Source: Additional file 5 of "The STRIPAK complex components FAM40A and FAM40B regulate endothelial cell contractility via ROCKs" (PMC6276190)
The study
The authors use siRNA to deplete FAM40A, FAM40B or CCM3, components of the STRIPAK protein complex, in human umbilical vein endothelial cells (HUVECs), and test the effects on the actin cytoskeleton, cell junctions and behaviour in an in vitro angiogenesis assay.

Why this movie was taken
It is one of six movies of the Matrigel assay (control, FAM40A or FAM40B siRNA, each with or without "Y", taken to be the ROCK kinase inhibitor Y-27632, used at 10 µM in this assay). Here HUVECs treated with FAM40A siRNA (which of the two siRNAs is not stated) were seeded 48 h after transfection onto a layer of polymerised Matrigel with the inhibitor. Single panel, phase contrast, no fluorescent marker; 4× or 10× objective (which one is not stated). Filming began 1 h after seeding, at 37 °C and 5% CO2, one frame every 30 min for 24 h (49 frames). No scale bar or clock is visible in the frames seen.

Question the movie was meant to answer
How do FAM40A-depleted endothelial cells behave and arrange themselves on Matrigel over a day when ROCK is inhibited?

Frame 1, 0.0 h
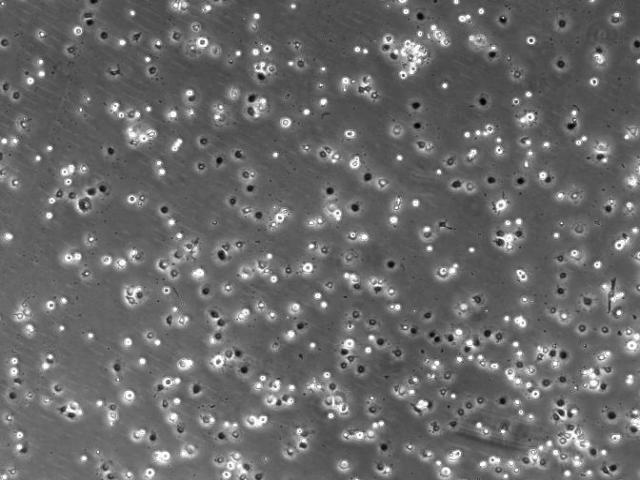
Human umbilical vein endothelial cells are starting out on Matrigel, a soft gel rich in laminin and collagen IV. On such gels, endothelial cells normally attach through integrins, extend protrusions, pull on the matrix and each other, and join into cords enclosing open spaces, usually within hours. This requires a balance: Rac- and Cdc42-driven actin extends the cells, cadherin junctions hold them together, and RhoA–ROCK–myosin II supplies tension. Too much tension can retract protrusions or collapse cords; too little can leave cells unable to pull a network into shape.

FAM40A (STRIP1) is a scaffold of STRIPAK, a phosphatase–kinase complex that also contains CCM3, whose loss raises RhoA/ROCK signalling in other endothelial studies. With FAM40A depleted and ROCK presumably inhibited, the movie asks how the cells organise when both are altered.

One hour after seeding, the cells have settled but scarcely spread. Nearly all are round, lying singly or in small clumps, and only a few show short, irregular processes. No cords link them. The mix of phase-bright and dark cells probably reflects differences in height, focus and flattening, so brightness alone cannot identify dead cells. The clumps may come from seeding or early adhesion; this frame cannot separate the two.

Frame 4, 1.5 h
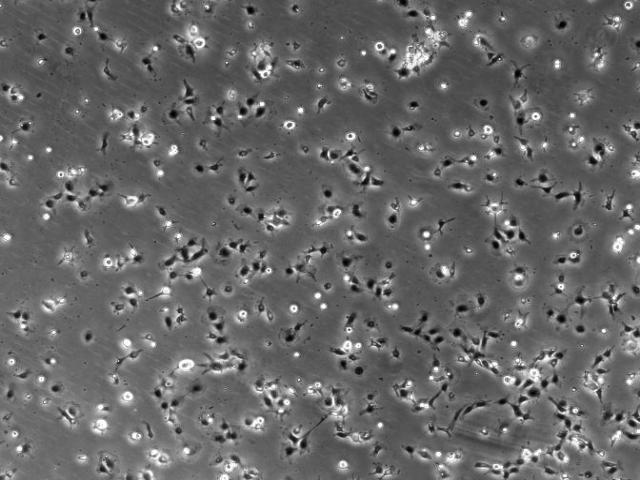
The cells have switched from settling to active spreading and are beginning to find one another. Most change shape after the first half hour: round cells flatten, then become spindle-shaped or star-shaped with thin processes. Many formerly phase-bright cells are now dark and spread, which supports the earlier caution about judging viability from brightness.

This fits integrin adhesion to the gel followed by actin-driven protrusion, which needs little ROCK activity. Inhibiting ROCK probably favours long, branched processes, but this movie alone cannot separate that from FAM40A loss or normal spreading.

Contacts follow protrusion. Where cells are dense, separate neighbours join into short chains, including a curved file of elongated cells that becomes continuous by 1.5 h. Elsewhere, a star-shaped cell reaches a nearby group with one slender process. Sparse cells mostly remain alone, so spacing probably limits early linking. Whether cadherin junctions have formed at these contacts cannot be seen, and no connected network exists yet.

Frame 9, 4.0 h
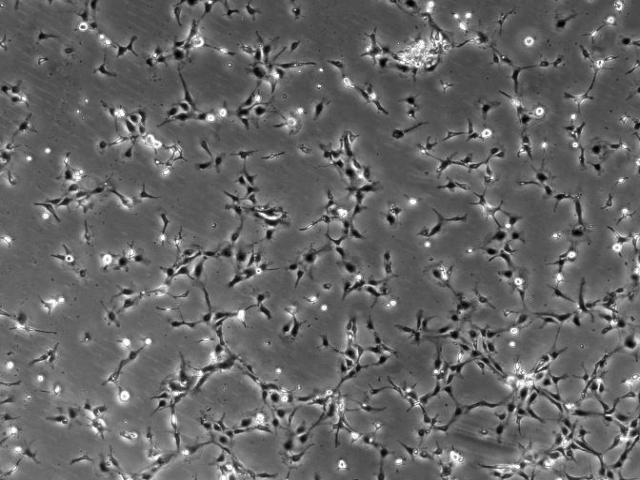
The cells have moved from pairwise contact to building cords, so a partial network now exists where they are dense. The order is clear in one region: by 2.0 h a loose arc of cells gains a flank of end-to-end elongated cells, which narrows as it extends. Between 3.0 and 4.0 h, a broken file of cells closes into a continuous strand linking this arc to a cluster above. Similar cords now border open spaces across the denser regions, while sparser areas still hold islands and single cells, supporting spacing as a limit.

Cells probably bridge gaps by Rac- and Cdc42-driven protrusion, then crawl along one another and the gel. The narrowing strands suggest some traction remains despite ROCK inhibition, perhaps from residual ROCK activity or other myosin activators such as MRCK or MLCK, though migration alone could also align cells. Many cells keep several thin processes, including those fanning out from clumps, as low ROCK activity would allow. FAM40A depletion has therefore not prevented early assembly under these conditions.

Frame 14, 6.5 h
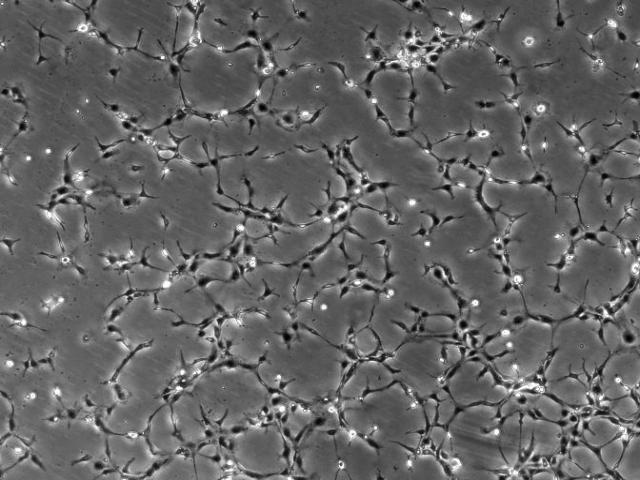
The cells are now joining separate cords into a wider network that encloses open spaces. In the upper part of the field, several star-shaped groups link stepwise into a nearly closed ring by about 5.0 h, and its sides then become smoother and thinner. Centrally, two neighbouring columns of cells are bridged by 4.5 h and enclose a small space; by 6.5 h cords run out from them to an isolated group on one side and to the dense region on the other. Sparse regions gain some chains but keep isolated islands.

The large phase-bright clump, still piled up at 4.0 h, loosens from about 5.0 h. Its cells flatten, and by 6.0 h strands below it form a loop with neighbouring chains. Many of its cells are therefore viable, and clumps can supply cells to cords. Reduced cortical tension under ROCK inhibition probably helps them spread out, but adhesion to the gel could do the same.

Cords straighten without the network collapsing into large aggregates, consistent with modest residual traction plus migration. Many cells still carry thin side processes, so remodelling is incomplete.

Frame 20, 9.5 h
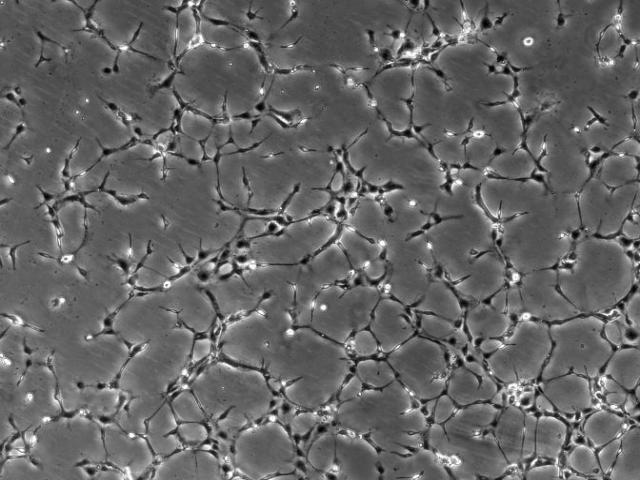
The cells are now turning a patchwork of cords into a more continuous polygonal mesh, mostly by bridging neighbouring groups and consolidating existing strands. In the dense lower right, a gap-crossing cord is complete by 7.0 h, then smooths and persists. Later, the central and right-hand groups join, and the left-hand group links to its neighbours. A thin chain reaches from the upper ring toward the former large clump, but its facing ends do not meet.

Some links already fail. In the centre, a cell that had hung between an upper cord and the strand below has lost its upper attachment by 9.0 h, through either retraction or breakage. That former clump keeps flattening into a cord. In the diagonal strand left of centre, scattered cells draw into a narrower bundle by 9.0–9.5 h, probably through crawling along one another plus residual traction. Large spaces mostly persist, so contraction is not overwhelming cohesion or gel attachment.

Phase-bright, rounded cells gather at a lower-right junction; they may be piling up, detaching or dying. Free-ended processes and sparse islands remain, so low ROCK activity may slow pruning, though distant partners could leave the same dead ends.

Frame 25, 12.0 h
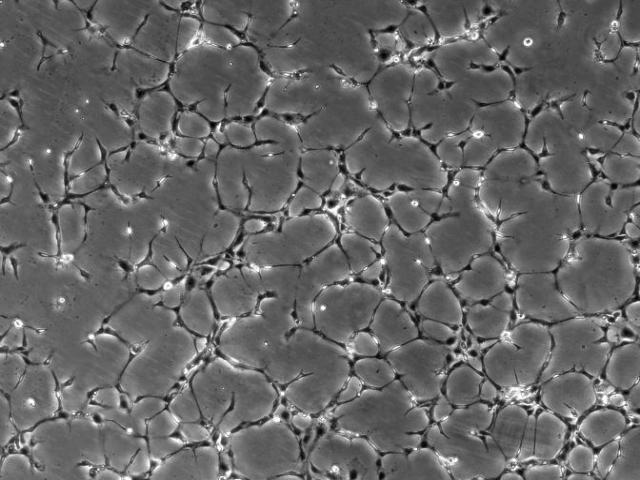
The cells are now closing gaps and trimming the network, and some links fail while others form. The star-shaped island right of the central column is incorporated by 12.0 h, as processes from both sides become cords around new enclosed spaces. Above and left of that column, a vertical chain closes another large loop, and the free upper end of a left-central cord joins the diagonal strand.

Links are also tested and lost. Below the central strand, the cell that had lost its upper attachment sends a long, thin process back to the same cord by 10.5 h and keeps it through 11.5 h; at 12.0 h only short stubs remain, one on the cell and one on the cord. The facing ends between the upper ring and the former clump still have not met. Stabilisation probably requires adhesion or more cells along the bridge, while failure could be retraction or breakage. Some pruning therefore continues despite presumed ROCK inhibition, though many free processes persist.

Smoother, rounded borders suggest cord tension, but spaces stay open. Sparse left-hand islands remain, and the bright junctional cells remain ambiguous.

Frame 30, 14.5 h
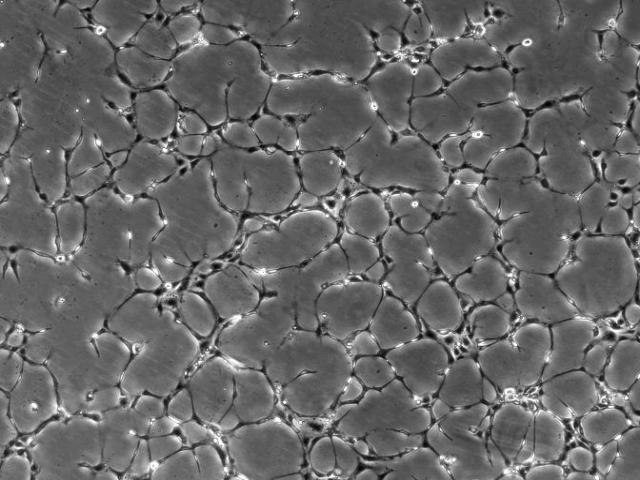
The network is now refining rather than spreading: cells close the remaining gaps while existing cords merge and round off. Along the top, the long-separated facing ends between the upper ring and the neighbouring group meet at about 13.5 h, and the cord they form persists and smooths. Beneath the diagonal strand, a free-ended side branch meets a thin process from above by about 12.5 h, enclosing a new space. At the far left, cells bridge an edge group to a neighbouring loop, so wide spacing delayed linking there without preventing it.

Beside the central strand, a tiny enclosed space narrows to a remnant by 13.5 h and is gone by 14.0 h, probably because cells on its sides zip together through adhesion. The cord right of the diagonal strand bends into a smooth arc, consistent with a balance between residual tension and anchorage at junctions and on the gel. Large spaces remain open, so there is no general collapse. Several free processes last the whole interval without finding partners, so pruning remains selective.

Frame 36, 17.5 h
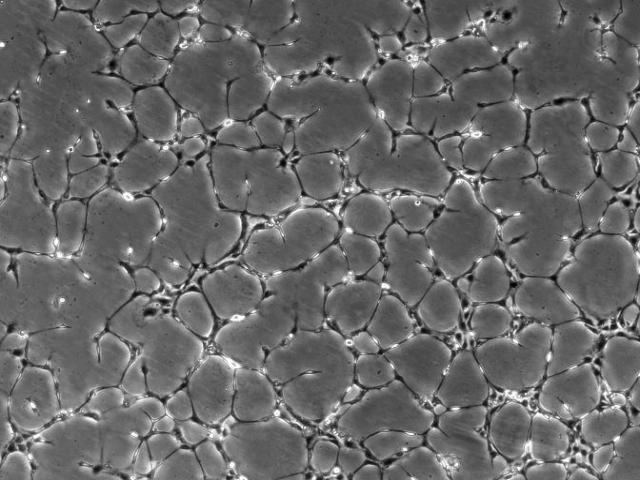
The cells are now condensing junctions and still closing a few gaps. On the right, a cord that had ended freely joins the strand below it by 17.5 h. Where several thin cords meet in the upper middle, cells draw into a compact, star-shaped node from about 15.5 h, and the broad diagonal strand narrows into a tighter bundle. Cells probably crawl along cords toward these nodes and stay there through mutual adhesion, with residual traction helping.

A few dark cells, already grouped below the lower end of the diagonal strand at 14.5 h, swing outward into the open space. From about 16.0 h the leading cell spreads a broad, faint fan ahead of it, still extending at 17.5 h. This looks like a lamella, which Rac-driven actin would be expected to build, so the group is probably exploring rather than aggregating. Another small group of dark cells at the top right stays put.

The top cord becomes irregular from about 16.0 h as dark cells bunch along it, which suggests cells redistribute even within established cords. Most large spaces persist. Long-lived dead-end processes remain and a new one enters the central oval space, so protrusion continues.

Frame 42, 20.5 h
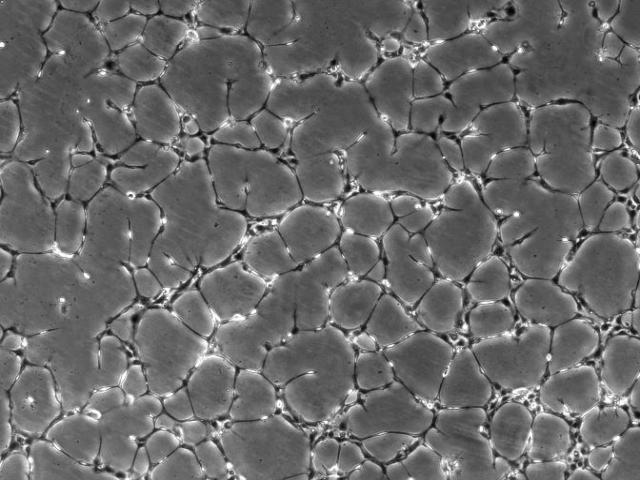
The cells are still remodelling a mature mesh, with new bridges and occasional failure, but no general collapse. The leading dark cell beneath the diagonal strand turns exploration into a link: its broad lamella points downward by 18.0 h, narrows to a tapered process and by 18.5 h touches the loop below, where cells have gathered. By 19.0 h this is a firm cord that persists, while the cells behind it stretch out along the strand. The small group was therefore at least partly a reservoir of motile cells. Meanwhile, the diagonal strand tightens into a straighter bundle, consistent with crawling plus residual traction.

The process entering the central oval has crossed it by 20.5 h, dividing the space in two, so a dead end can eventually find a partner. An isolated three-armed cell at the upper left also joins the cord above by 20.5 h, after a process grows down to meet it. By contrast, the thin link from the star-shaped node above and right of the oval opens by 20.0 h, merging two spaces, through either retraction or breakage. FAM40A-depleted cells thus remain protrusive and cohesive under presumed ROCK inhibition, although individual links remain fragile.

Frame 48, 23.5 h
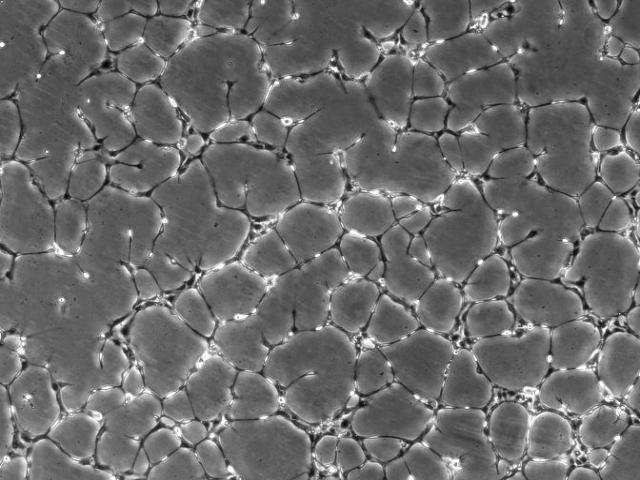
The cells are still making fine adjustments to a near-settled mesh, mainly by closing short gaps and drawing the smallest loops into compact nodes. Right of centre, a free-ended process meets its neighbour by about 22.0 h and encloses a small space. Further up, a short stub touches the cell end above it by 21.5 h and is a complete cord by 22.0 h. At the lower left, a process growing up from the bottom strand reaches the cord above by about 22.5 h and divides a wide space. A tiny space at a central junction shrinks to a knot of cells, and a small upper ring condenses, while nearly all large spaces stay open. Adhesion plus weak traction could explain this, since small loops need little force or migration to close.

The thin bridge completed by 20.5 h persists, and an upper-right cord straightens between its junctions, suggesting tension held by anchorage. Yet several dead ends barely change, and an upper-left node sends out a longer process. The cells therefore remain protrusive near the end of the day. Dead ends could reflect weak retraction under ROCK inhibition, FAM40A loss or simply distant partners.

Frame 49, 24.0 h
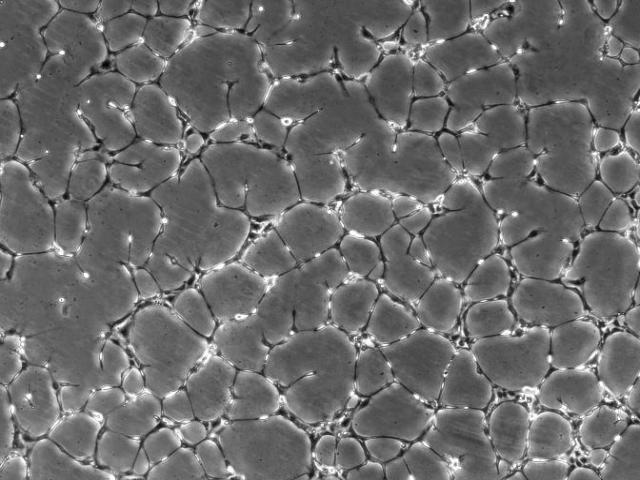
The network is close to steady in this last half hour, but the cells still make one new link. At the lower left, a short process that had pointed into an open space lengthens, meets the cord opposite and divides that space. This shows that a dead end can still find a partner after a day. Nearby, cells round a tiny pointed loop into a smoother oval, and a short side process on a neighbouring cord lengthens. Elsewhere nearly every junction, large space and dead end is where it was at 23.5 h. Tension along the loop's border, or cells shifting around its corners, could produce the rounding.

Over the day, FAM40A-depleted HUVECs with ROCK presumably inhibited spread, joined into cords and kept a broad polygonal mesh without general collapse. Protrusion and cohesion therefore suffice here, with residual traction probably helping. Many free-ended processes and sparse regions remain, as weak retraction or wide spacing would predict. This movie by itself cannot separate what FAM40A loss and the inhibitor each contribute, and phase contrast does not show junction composition or lumens.

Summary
Endothelial cells build a network on Matrigel by adhering, extending protrusions, holding on to neighbours and pulling on cords anchored in the gel. At 0.0 h (1 h after seeding), the FAM40A-depleted cells were round, single or clumped. By 1.5 h most were spreading into spindles and stars, and dense neighbours formed short chains. Cords appeared by 4.0 h and bordered open spaces by 6.5 h, while the large upper clump loosened and its cells joined nearby strands. By 12.0 h bridging had produced a polygonal mesh, although some thin links were lost.

Most gaps closed by about 15 h: separate open spaces rose from about 38 at 5.0 h to 64 at 10.0 h and 76 at 15.0 h, then only to about 84 at 22.5 h. Cells meanwhile narrowed bundles, condensed nodes and rounded the spaces' borders. Change slowed steadily, and the mesh was nearly steady from 23.5 to 24.0 h, though one more bridge formed. Large spaces mostly stayed open, so adhesion and gel anchorage probably balanced a modest residual traction. Protrusion presumably came from Rac- and Cdc42-driven actin, but no molecule was visible here.

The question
With ROCK presumably inhibited, FAM40A-depleted cells spread, migrate, link and maintain a broad polygonal network for a day without general collapse. The movie answers the descriptive question clearly for this field.

By itself it cannot say what the inhibitor changes, but the matched movies help. FAM40A-depleted cells without inhibitor stay rounded and clumped far longer and end with an incomplete network: about 4 open spaces at 5.0 h and 26 at 22.5 h. With inhibitor the final count is close to the control movies (about 77 without inhibitor, 108 with it). Reduced spreading after FAM40A depletion has also been reported in PC3 cells (PMC3201212). Together this suggests that excess ROCK activity limits spreading and linking when FAM40A is lost, and that the inhibitor largely restores them. The inference is limited: there is one field per condition, cells covered less of the untreated field at the start, and neither knockdown nor ROCK activity is visible.

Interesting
1. Many dead-end processes last for hours; one inside the large upper ring is present from 9.5 h to the end. Weak retraction under ROCK inhibition could explain this, but the FAM40A-depleted movie without inhibitor also ends with many free ends, so distant partners, strong gel adhesion or FAM40A loss itself remain possible. Persistence is clear; cause is uncertain. Measure process lifetimes across all six conditions at matched density, and wash out the inhibitor mid-movie.

2. Clumps can release cells: the upper clump spreads into cords between about 5.0 and 12.0 h, and one of a small group of dark cells spreads a broad lamella from about 16.0 h that becomes a new cord by 18.5–19.0 h. Clumping is therefore not always terminal. I am fairly confident of the release, less so of its mechanism. Track labelled nuclei with a death dye, and perturb Rac1 and VE-cadherin separately.

3. Several tiny loops shrink into nodes while most large spaces survive, although some small loops persist. Closure may depend on size, through zippering or line tension. Confidence is moderate. Measure loop area against survival, then cut cords by laser and compare recoil with and without a myosin II inhibitor.

